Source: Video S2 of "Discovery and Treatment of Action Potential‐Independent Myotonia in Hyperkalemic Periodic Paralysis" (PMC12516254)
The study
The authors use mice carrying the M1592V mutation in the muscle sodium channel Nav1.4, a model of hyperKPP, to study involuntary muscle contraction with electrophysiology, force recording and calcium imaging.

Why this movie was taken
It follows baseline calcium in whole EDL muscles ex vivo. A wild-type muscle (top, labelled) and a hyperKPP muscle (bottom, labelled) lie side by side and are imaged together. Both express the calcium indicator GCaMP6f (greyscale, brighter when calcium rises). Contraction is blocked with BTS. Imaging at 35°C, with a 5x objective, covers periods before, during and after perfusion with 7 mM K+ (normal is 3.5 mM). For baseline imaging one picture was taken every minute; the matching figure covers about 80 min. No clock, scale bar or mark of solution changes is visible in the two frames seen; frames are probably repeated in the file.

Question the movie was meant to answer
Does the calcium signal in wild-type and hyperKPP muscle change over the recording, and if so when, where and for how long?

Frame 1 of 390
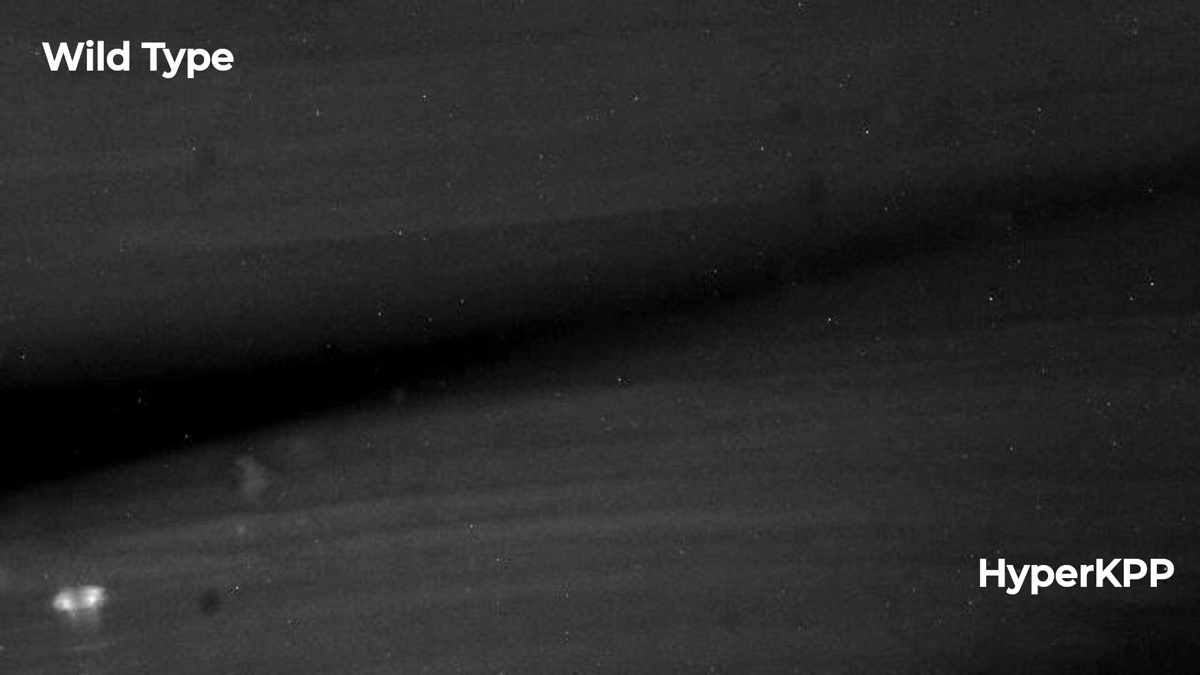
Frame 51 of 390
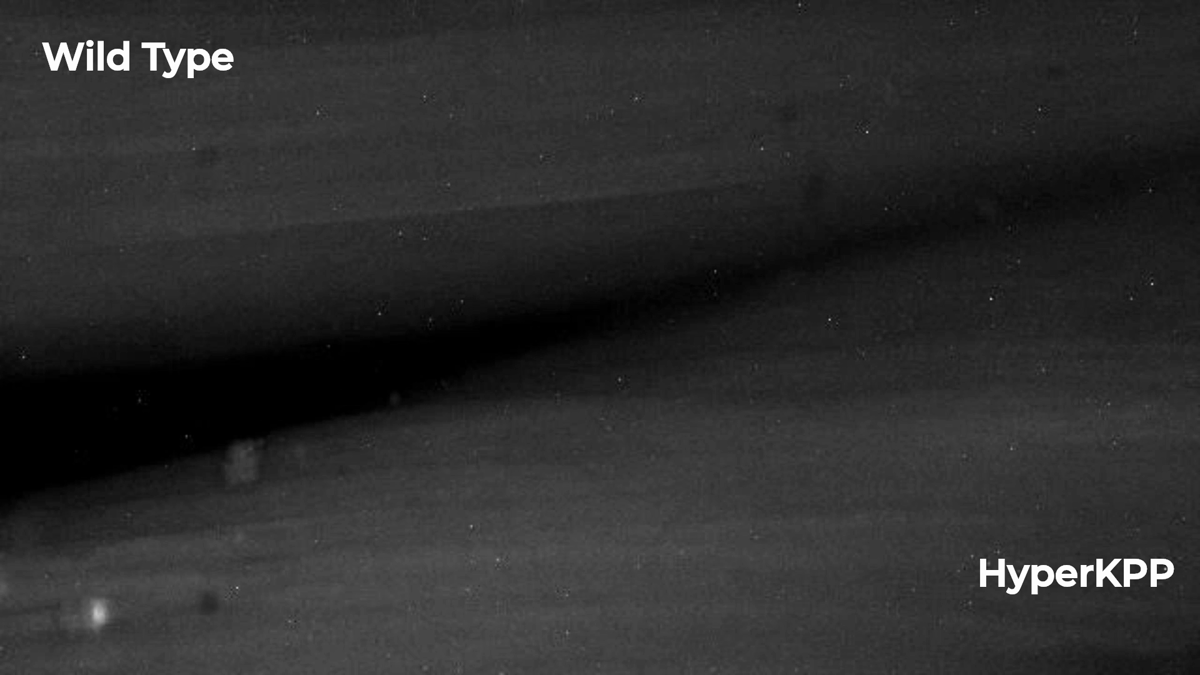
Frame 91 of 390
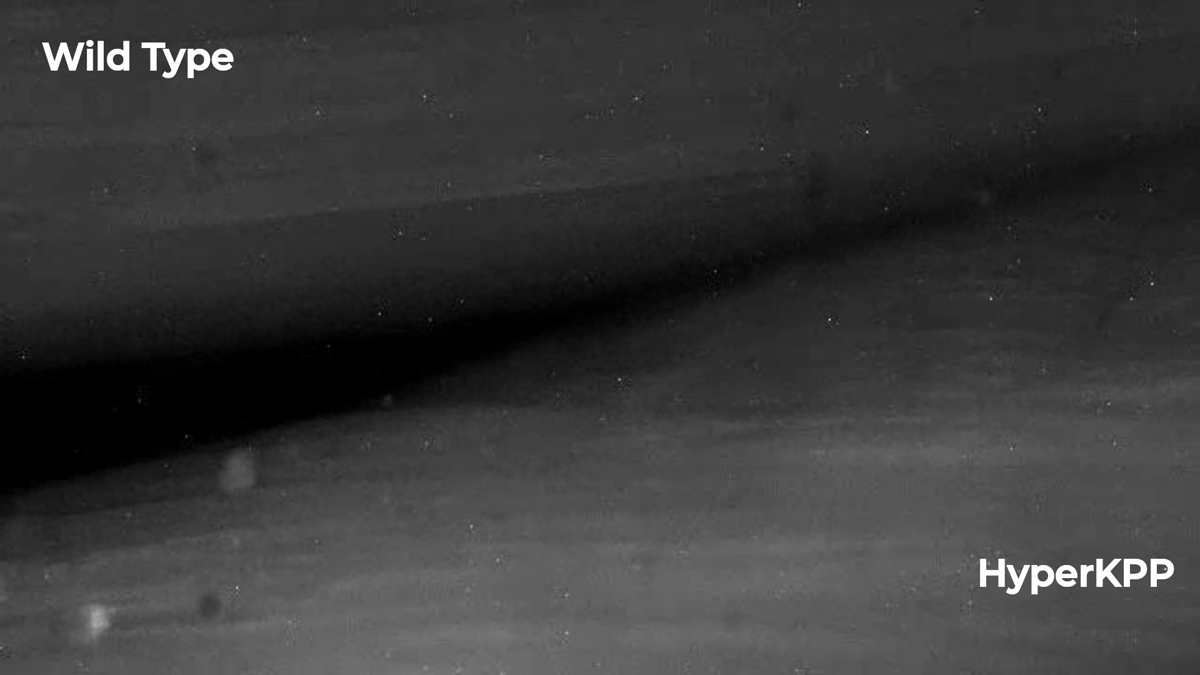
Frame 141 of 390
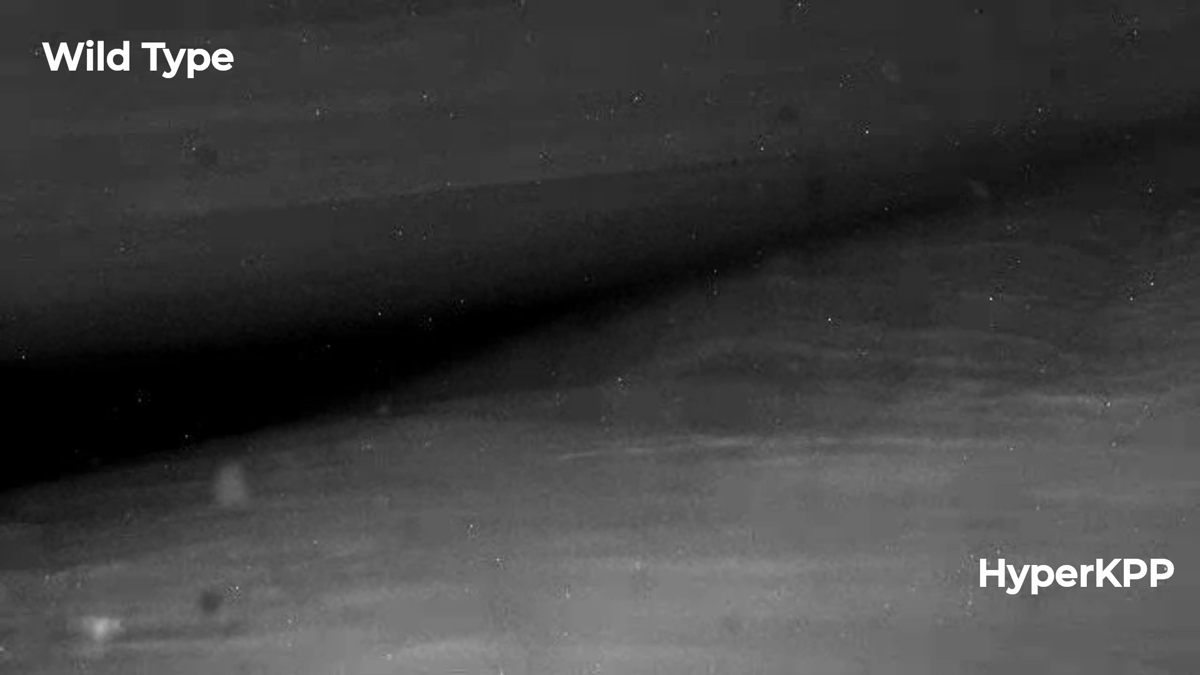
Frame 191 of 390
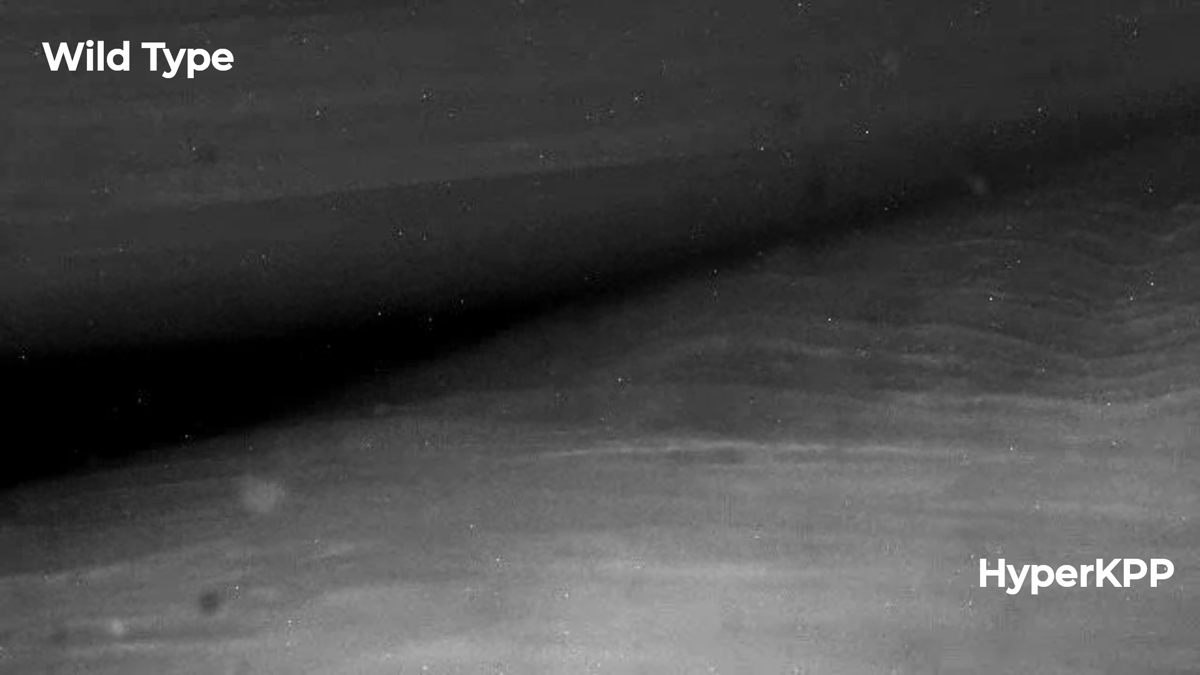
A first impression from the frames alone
Discrete fibre events come before the general rise and then stop. Seen: one mutant fibre lights along its visible length in one picture (frames 31-35) and is dark in the next; a weak streak follows at frames 42-45; after the general rise begins no such stripe is seen. Inference: fibres may pass from hyperexcitable (myotonia) to inexcitable (depolarization block) as calcium starts to climb, which would show two kinds of calcium disturbance in one muscle. Only one clear event was captured, so chance sampling or reduced contrast on a brighter background could explain the order.

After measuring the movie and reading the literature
Single mutant fibres flash before the calcium climb
In one movie, one mutant muscle fibre briefly lit up with calcium while potassium was still normal, minutes before the muscle's slow calcium climb steepened, but with one picture a minute and a break where potassium was raised the movie cannot show that such flashes then stopped.

In hyperKPP muscle a leaky sodium channel can make single fibres fire on their own (myotonia). The first reader saw one mutant fibre light up, a weaker streak later, then a muscle-wide calcium rise without stripes, and wondered whether fibres pass from overexcited to blocked. That last step is untested: there is no voltage recording, stimulation or fast imaging of this fibre.

One flash in one muscle is certain. The file holds 78 pictures, one per minute, each shown five times. In picture 7 alone a fibre-width band brightens by about a third to two thirds along most of its visible length and is gone a minute later; wild-type muscle does nothing. The second streak, in picture 9, is local, three to five times dimmer and fades only partly, and its score is below that of a persistent line later on, so I count it as doubtful.

The order needs correcting. The published trace places picture 7 in normal potassium, before high potassium began at about 10 min. One mutant edge was already rising then, while the belly's rise became about four times steeper after the change. The flash precedes the steepening, not all rise.

The stop is weaker. Bright flashes would have been seen later: copies of the event at quarter size were found 51 of 51 times. Half-size copies of the second streak were found 0 of 51 times. The sequence is also disturbed between pictures 10 and 11, where picture-to-picture similarity is the lowest of 77 pairs in both muscles. That is when potassium was raised and when the paper says fibres flash for 1-5 min, filming them in fast mode. Missing time there is my inference; a smaller disturbance at the return to normal potassium suggests a solution or focus effect instead. Video S1, the only other movie, shows many mutant fibres flashing.

The paper already gives the two-mechanism reading with better evidence: discharges in two impaled flashing fibres, none in 18 fibres during the sustained rise, and brief force peaks, some in normal potassium, before smooth prolonged force. The picture-7 bump is plotted without comment. An earlier study of the same mutation reported sudden contractures, one followed by loss of force.

Against block: the flashed fibre returned near baseline, then rose to 2.5 times, between its neighbours, and muscles in 7 mM potassium sat near -65 mV.

Verdict: a genuine single-fibre flash, most likely spontaneous myotonia (about 0.85), already covered by the paper; 'then stop' is not shown. Fast imaging with voltage recording from one fibre through both phases would decide it.

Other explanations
1) Hyperexcitability then depolarization block in the same fibre. For: bright fibres did not fire (0 of 18), and no bright stripe appears after picture 10. Against: the flashed fibre returns near baseline (67.1, 67.3, 67.7, 65.9 in pictures 8-11), then rises to 2.5x, between its neighbours (2.3x and 2.9x; a third track 2.0x). Resting potential in 7 mM K+ is near -65 mV, and bringing wild type to -66 mV did not reproduce the rise. Excitability untested. About 0.25 that loss of excitability materially explains the silence.
2) Flashes continue but are hidden by the brighter background. Large ones would be found (51/51 at quarter size), weak ones not (0/51 at half of event 2). About 0.15.
3) Motor-axon discharge. No nerve block described, so not excluded here; against it, the event is one fibre-width band in an isolated muscle and the paper recorded myotonic discharges in 2 flashing fibres. About 0.05.
4) Artefact. Event 1: excluded by shape, size and no wild-type change. Event 2: about 0.35 edge brightening or small movement.
5) Chance order. Two events both in the first 10 of 78 pictures: p about 0.015, post hoc; with event 1 alone 0.13.

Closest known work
PMC12516254 (source paper, opened) is nearest: same mouse, both calcium disturbances, voltage recordings of each, same order in force. It does not comment on this flash or follow one fibre through both phases. What is left as new: only that remark on one fibre.
PMC4760441 (opened, passages): same M1592V mutation; sudden EDL contractures without stimulation, one followed by loss of tetanic force; hyperexcitable periods proposed as the cause of stiffness. Force and EMG, no fibre calcium imaging in the passages read.
PMC8079152 (opened, passages): myotonia congenita; plateau potentials at -25 to -35 mV lasting many seconds explain transient weakness. Similar depolarized, inexcitable state, different disease and much shorter.
Searches found nothing closer.

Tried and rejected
Drift, focus or illumination as the cause of event 1: rejected.
Detection loss as the reason for later absence: rejected for large flashes, kept for weak ones.
Flashed fibre as seed of the rise: not supported.
Wild-type displacement after picture 10: the estimate (about -11, 16 px) sits at the search limit and is not trusted; the correlation drop does not depend on it. Averaging two pictures each side keeps the drop (0.02 wild type, 0.25 mutant), but mutant values at pictures 15-19 are also low (0.33-0.38), so the mutant part is partly real change.
Figure 3A as the same muscle pair as this movie: suggestive by eye only, panels too small and dark spots fixed in the optics; not used.
Failed calls: 12 (memory), 26 (function argument), 31 (no output). Video S1 flash durations were measured in file frames only, time base not checked.

